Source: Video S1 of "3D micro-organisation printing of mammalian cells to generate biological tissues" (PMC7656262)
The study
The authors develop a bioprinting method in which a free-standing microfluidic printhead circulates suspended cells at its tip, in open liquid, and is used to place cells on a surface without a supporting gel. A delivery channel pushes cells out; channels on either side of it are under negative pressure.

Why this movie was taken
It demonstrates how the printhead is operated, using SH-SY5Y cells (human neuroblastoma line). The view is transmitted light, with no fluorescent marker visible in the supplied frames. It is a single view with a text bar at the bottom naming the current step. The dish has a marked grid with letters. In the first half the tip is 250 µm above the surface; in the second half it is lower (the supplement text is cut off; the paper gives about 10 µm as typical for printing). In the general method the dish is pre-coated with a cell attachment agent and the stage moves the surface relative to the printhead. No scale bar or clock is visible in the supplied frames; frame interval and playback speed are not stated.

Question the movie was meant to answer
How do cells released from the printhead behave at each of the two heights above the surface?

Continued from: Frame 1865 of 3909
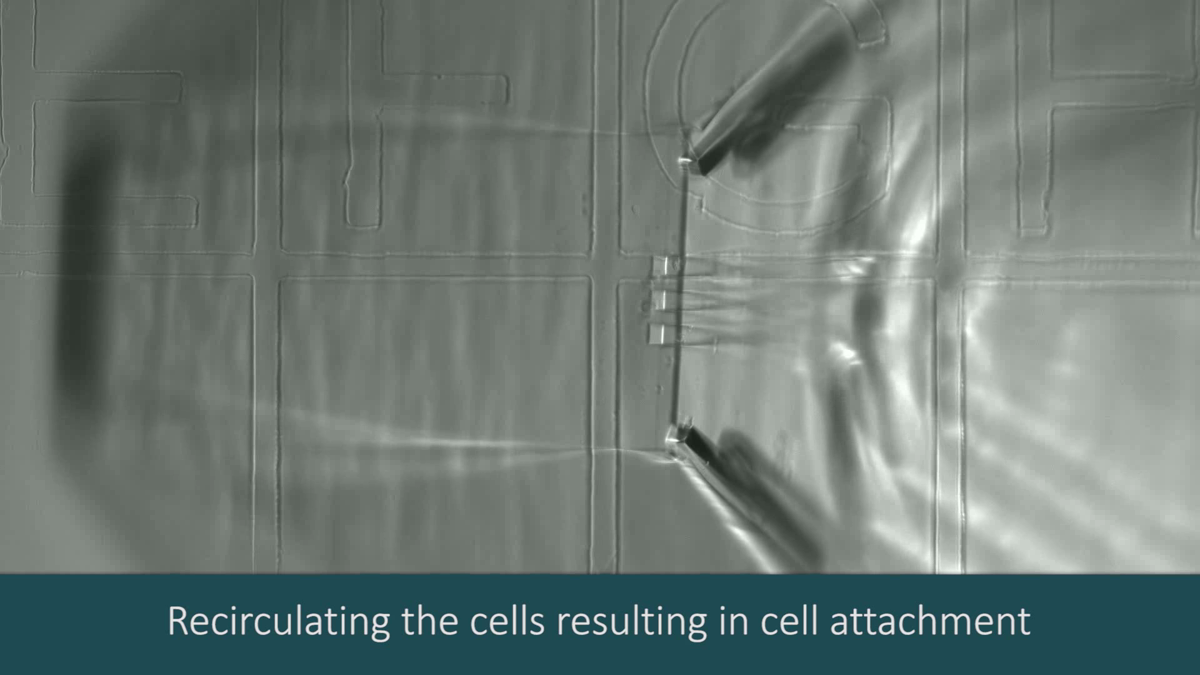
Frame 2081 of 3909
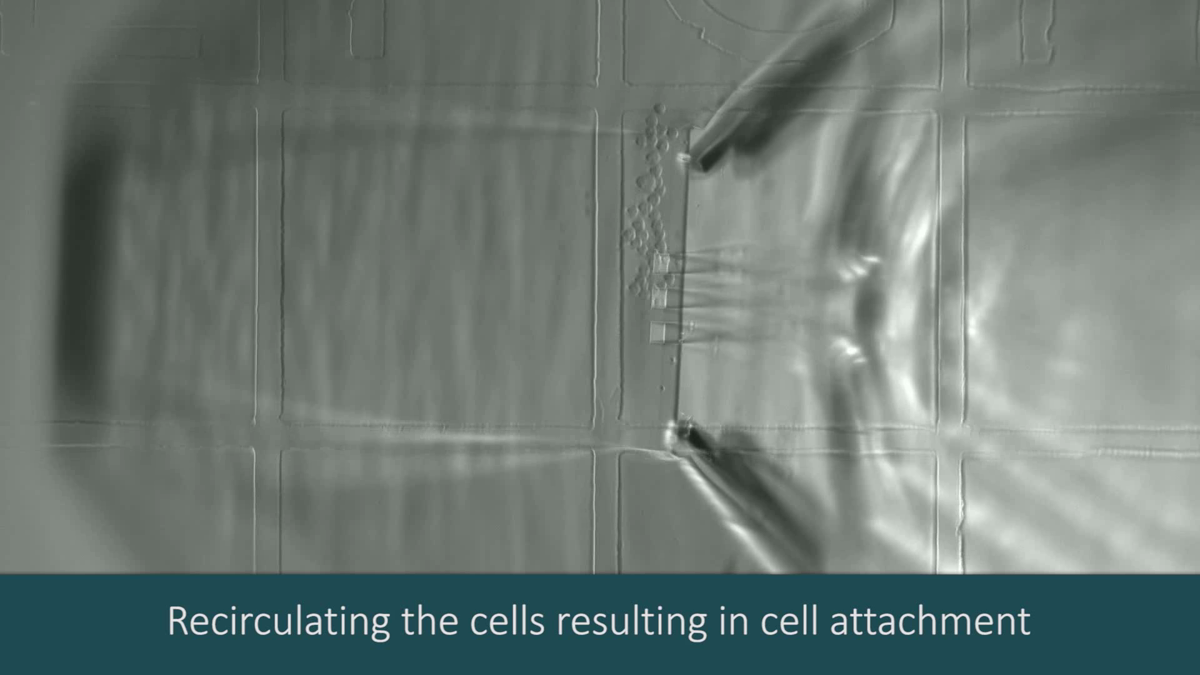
The SH-SY5Y cells now stay on the dish, meeting the test set in my last note. The first cells lie beside the same grid line throughout, and as the stage steps onward they travel with it past the upper suction opening, drawing out a band several cells wide, while the tip stays put. The earlier granular patch was therefore almost certainly cells arriving. Suction no longer recaptures every cell: in the narrow gap, contact with the dish probably comes first, and flow near the wall is slow enough for bonds, or at least friction, to hold.

The cells are still rounded, many touching in loose clusters, with no spreading or processes. That fits early, weak attachment, before actin-driven flattening, which usually takes many minutes or longer. Larger units may be unseparated clumps. While the stage pauses late in the interval, the band stays in place with little obvious growth, so release may be uneven. Texture across the upper openings suggests that cells are still present there.

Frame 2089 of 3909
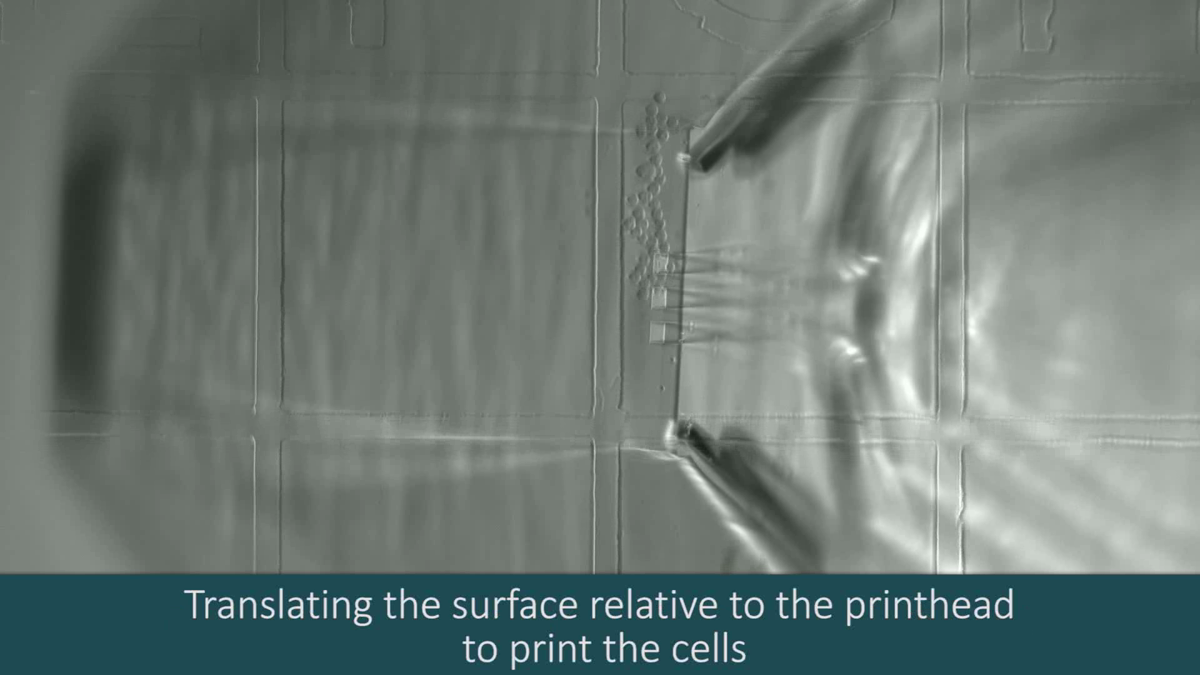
The deposited SH-SY5Y cells hold their place on the dish as the caption announces printing. The stage was already under way and simply continues, carrying the dish along by a little more than a cell's width in these few frames. The whole band moves with the grid, past the stationary openings, with its clusters keeping the same arrangement. No cell visibly rolls back or is drawn into suction, so the cells' grip on the dish, and perhaps on each other, withstands this steady travel.

It is a mild test for cells already beyond the tip, because liquid next to the dish moves with it and adds little shear. Cells beside the upper opening face a harder one, since suction pulls on them most strongly, and they too appear to stay.

I see no clear new cells filling the freshly exposed surface. Whether the band becomes a continuous line will probably depend on how fast cells arrive and bind relative to stage speed.

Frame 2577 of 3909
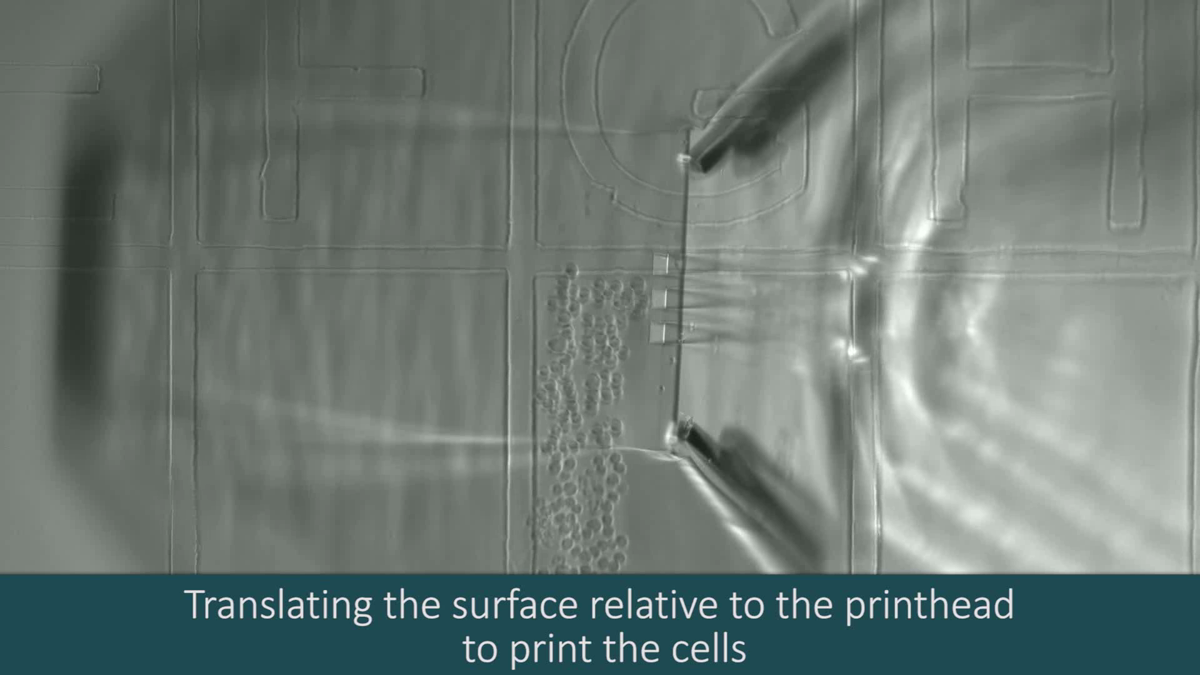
The SH-SY5Y cells are building up from a thin line into a patch, because the dish now carries each deposited strip past the outlet and back, and new cells attach beside it. The dish first runs one way, extending the first strip. It then steps sideways and returns, and a second strip grows on the tip-facing side, leaving a band about five or six cells wide that moves rigidly with the grid. Late in the interval the dish steps sideways again, and a few cells now lie between the band and the openings, probably the start of a third strip.

Gaps remain, so delivery is probably clumpy. More cells appear next to the openings while the dish sits at nearly the same position, suggesting that local density depends on dwell time. The cells lie mostly side by side in one layer, probably because a gap near one cell diameter discourages stacking.

Earlier cells keep their places as the outlet flow works beside them, so their grip survives renewed shear. They are still round, so attachment is early, without visible spreading.

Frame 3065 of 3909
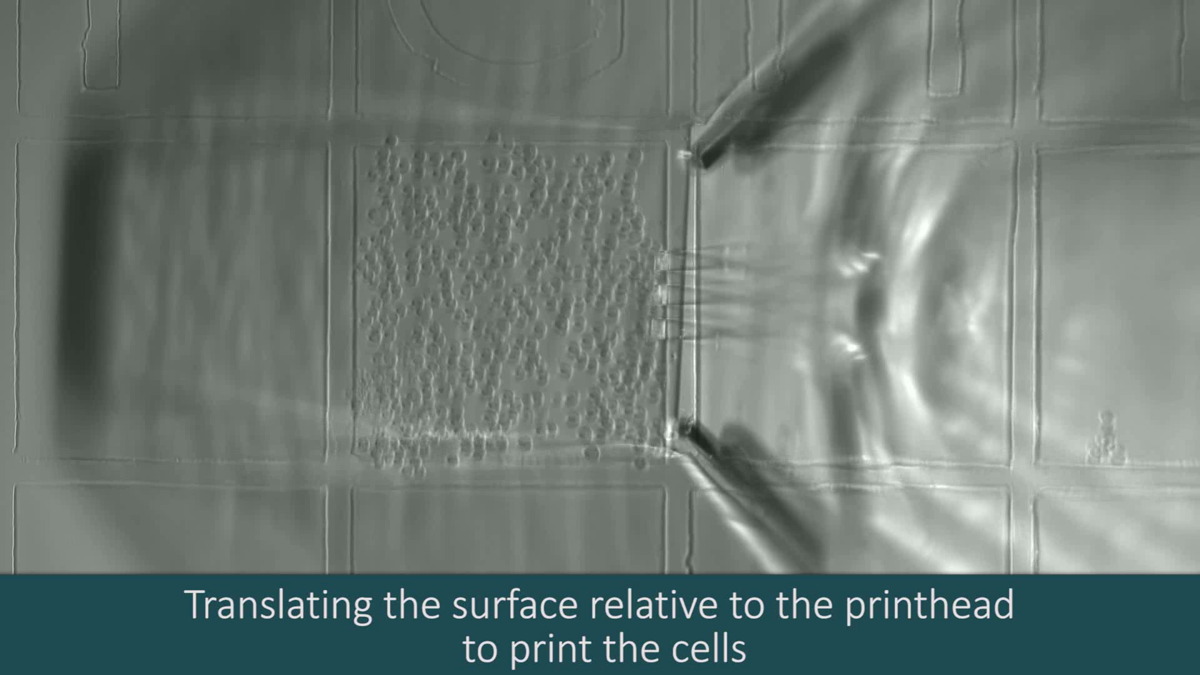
The SH-SY5Y cells have grown from a narrow band into a sheet that nearly fills one grid square, because repeated strips now lie side by side and adhesion has kept the earlier ones in place. The third strip fills in as the dish carries the band lengthwise past the outlet. The dish then steps sideways by about four cell widths and reverses, and a fourth strip begins. In the last sixth of the interval the movie fades from this band into a later view of the nearly finished sheet. The remaining strips were therefore laid while nothing was shown, and the jump says nothing about faster binding.

The sheet remains mostly one cell deep, with small bare gaps, and some cells overrun the lower grid line. Before the fade, two rounded objects lodge just inside the upper opening for a while and then vanish, suggesting that suction still recaptures some cells, so attachment is probably partial. The cells are still round, with no processes: this is an assembled layer, not yet visibly a spread or connected tissue.

A small cluster rests two squares beyond the sheet in the new view; it was not in frame before the fade, so its origin is unknown.

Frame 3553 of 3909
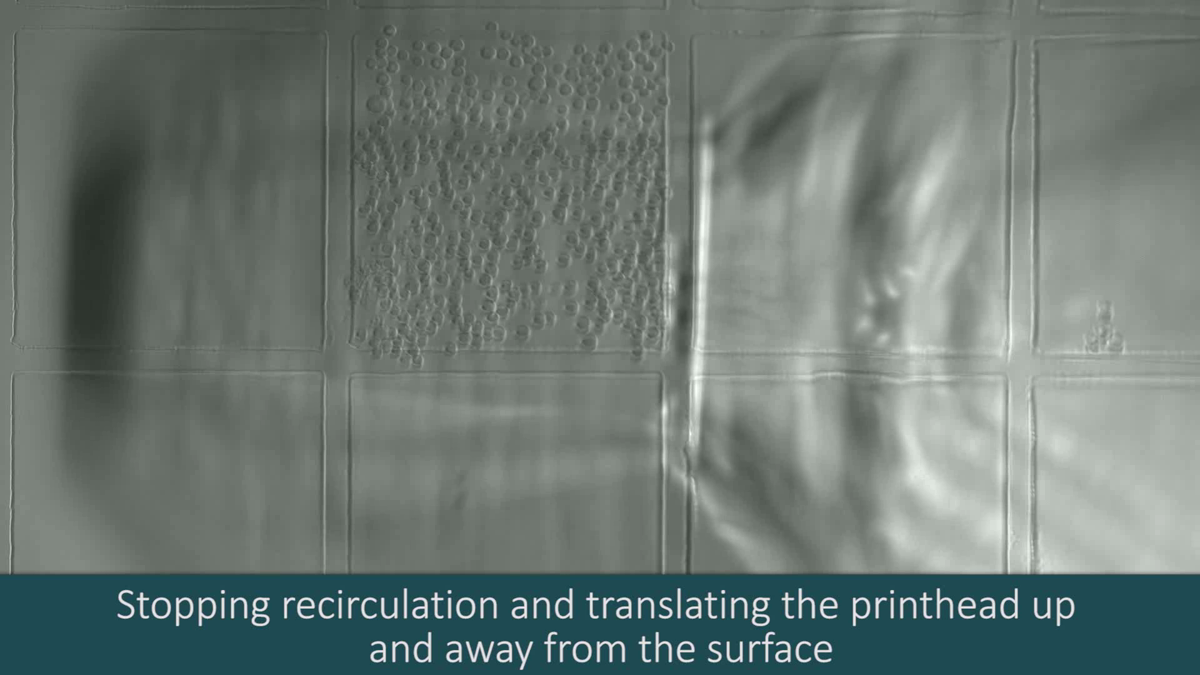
The SH-SY5Y cells pass from being assembled to being left alone: the last cells are added, then the printhead that delivered and reclaimed them is withdrawn. The dish makes two more lengthwise passes, out and back, and cells fill the edge nearest the openings, completing a patch that almost matches one grid square. The dish then stands still. Later the tip and its openings blur in several steps while cells and grid stay sharp, so the printhead is lifting, as the caption says. By the end its edge is at least as blurred as it was at the raised height, so the lift is probably already large.

The patch keeps its outline, with no visible peeling even beside the openings. Raising the tip draws liquid into the widening gap, probably tugging briefly on nearby cells, so their early grip withstands this too. No plume or new scatter of cells appears in the adjoining squares, suggesting delivery stopped cleanly; whether flow itself has ceased is known only from the caption.

The small cluster two squares away moves with the grid, so it rests on the dish. The printed cells remain round; without suction, their contacts can probably strengthen, but spreading is not yet visible.

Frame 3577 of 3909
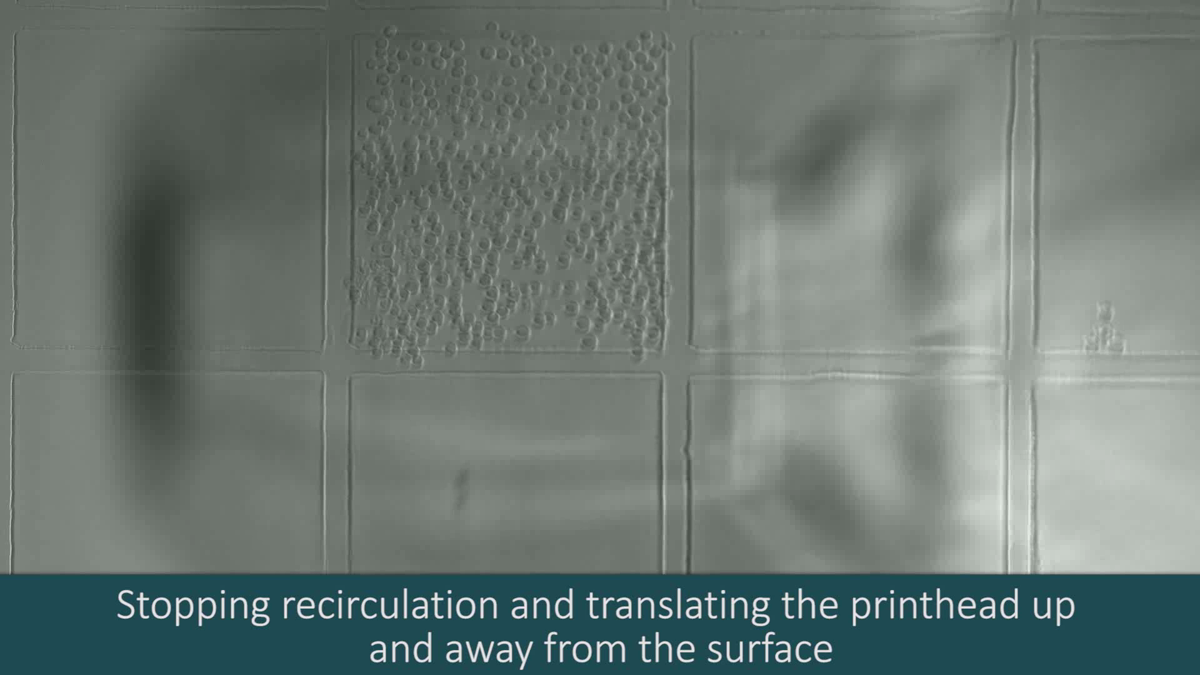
The printed SH-SY5Y cells stay attached as the printhead starts to leave, so their hold no longer depends on confinement beneath the tip. Nothing changes at first. Then, late in the interval, the tip edge and openings dissolve into blur and jump sideways away from the patch, while the cells and grid stay sharp and still. Because the tip had already lifted well off the dish, this is mainly a fast sideways retreat; some of the new blur is probably motion, and some may be further rise.

The patch's outline and gaps are unchanged, even along the edge that lay beside the openings, so liquid dragged along by the departing tip was too gentle to peel off even newly arrived cells. Apart from the small cluster two squares away, the surface under the printhead shows no obvious cells, which supports deposition confined to the outlet's front. Any cells shed during the lift could still be sinking. The attached cells remain round, so spreading has not visibly begun.

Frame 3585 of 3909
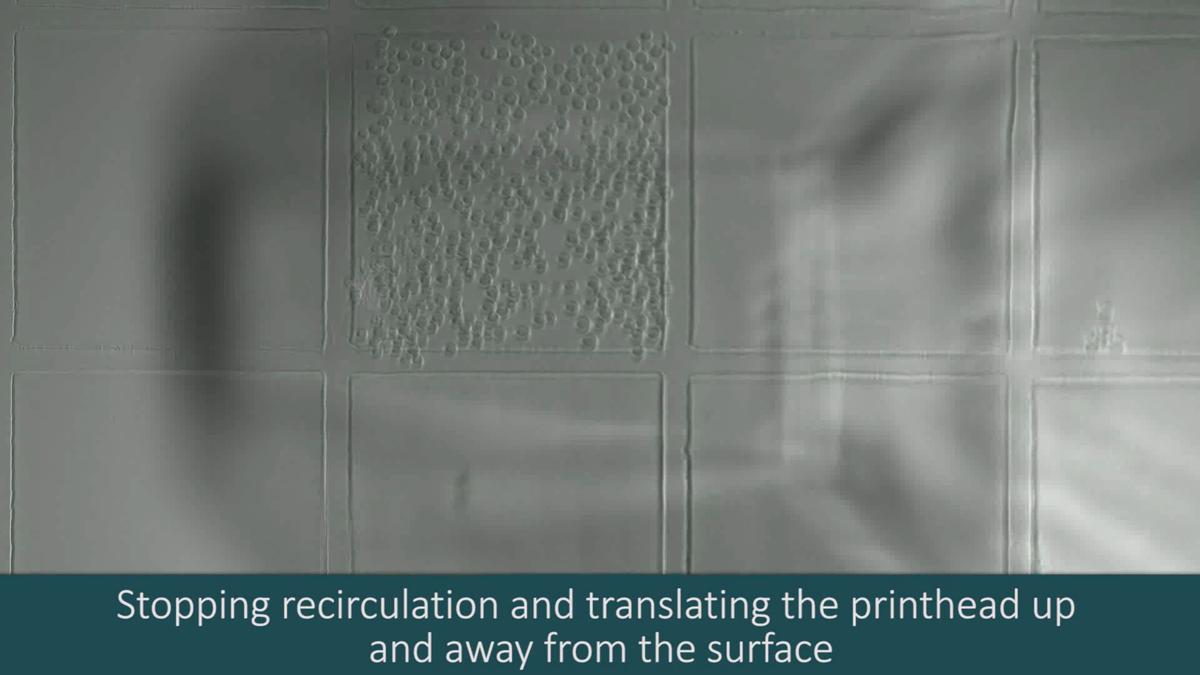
The printed SH-SY5Y cells do not visibly respond as the printhead draws further away. Its blurred outline slides sideways, away from the patch, while every cluster and gap in the sheet keeps its place on the sharp grid. Medium dragged along by the retreating tip is therefore too weak at the dish to dislodge the cells. This is probably a gentler test than printing, because shear at the surface falls as the gap widens, so it shows that the cells stay put without measuring how strong their bonds are.

The small cluster two squares away also holds still. It lies beneath the printhead's path and was there before the retreat began; whether it was dropped there or settled earlier is unknown. No new cells come to rest in the squares between. The printed cells remain round, and these few frames are too brief to expect spreading.

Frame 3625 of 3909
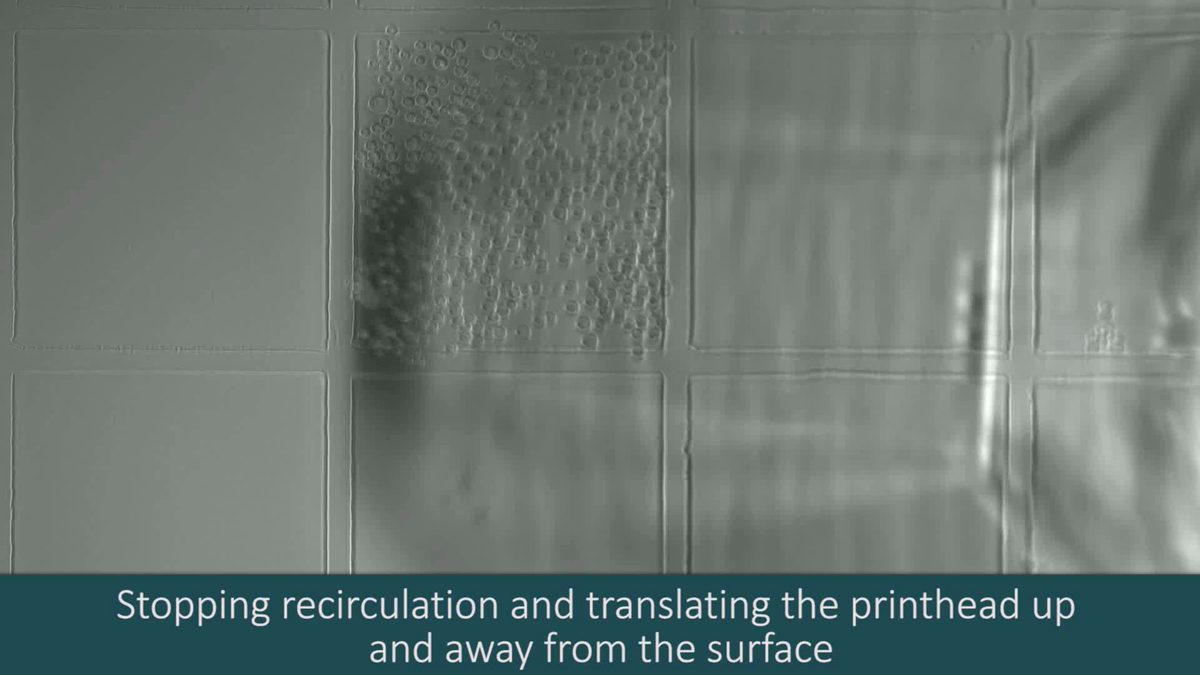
The printed SH-SY5Y cells stay anchored while the printhead retreats in steps, with pauses between. The patch keeps the same outline and gaps, and no loose cells appear on the newly uncovered squares, so drag from the moving tip still falls short of what would dislodge them. The cells at the patch edge furthest from the tip turn paler and ring-like as the printhead's shadow reaches them; this altered lighting is not swelling, death or spreading.

The same edge holds a soft, raised-looking clump, faintly visible before and clearer against the shadow. It is probably cells stacked above the focal plane, so the mostly one-cell-deep sheet has at least one local exception. Cells there would be held mainly by neighbours rather than the dish, yet the clump stays put.

The tip edge sharpens at each pause, so the blur between pauses is largely motion. It is nevertheless broader at rest than before the retreat began, so the tip has probably also risen further. Blurred material near the small distant cluster travels with the printhead, so it is not newly deposited cells.

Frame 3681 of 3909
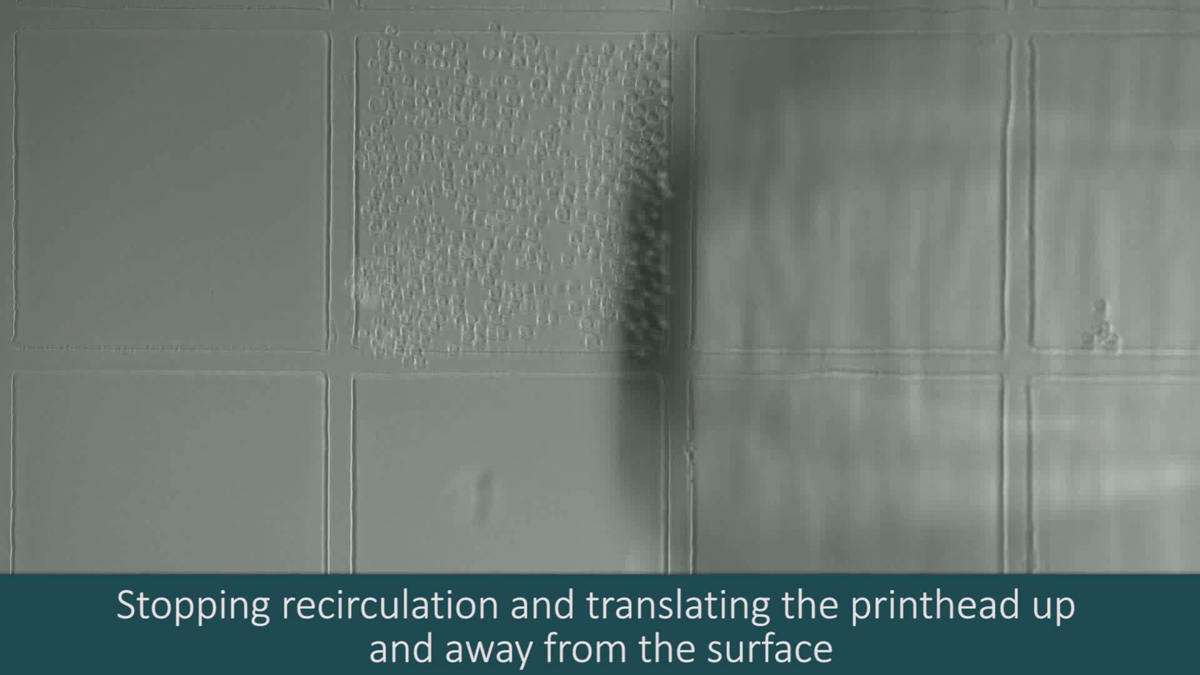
The printed SH-SY5Y cells remain anchored and round as the printhead withdraws in two quick sideways steps with a pause between, and its tip leaves the view. The patch keeps its outline and gaps, and no new cells come to rest on the surface being uncovered, so early adhesion still outlasts the drag of the retreating tool.

The cells at the far edge come out of the shadow evenly lit and bright-rimmed, without the darker shading they had beneath the printhead, while those the shadow newly crosses change in turn. The look of each cell follows the position of the printhead's edge, so this is lighting and not a cell response. The soft clump at that edge also stays put, but remains too blurred to prove stacking.

The small distant cluster holds its shape as the tip passes beyond it, and the blurred material beside it has gone, supporting the view that only the cluster rests on the dish. With most of the patch clearly lit, many cells still have bare surface beside them, leaving room to flatten or extend processes later. Neither is visible yet.

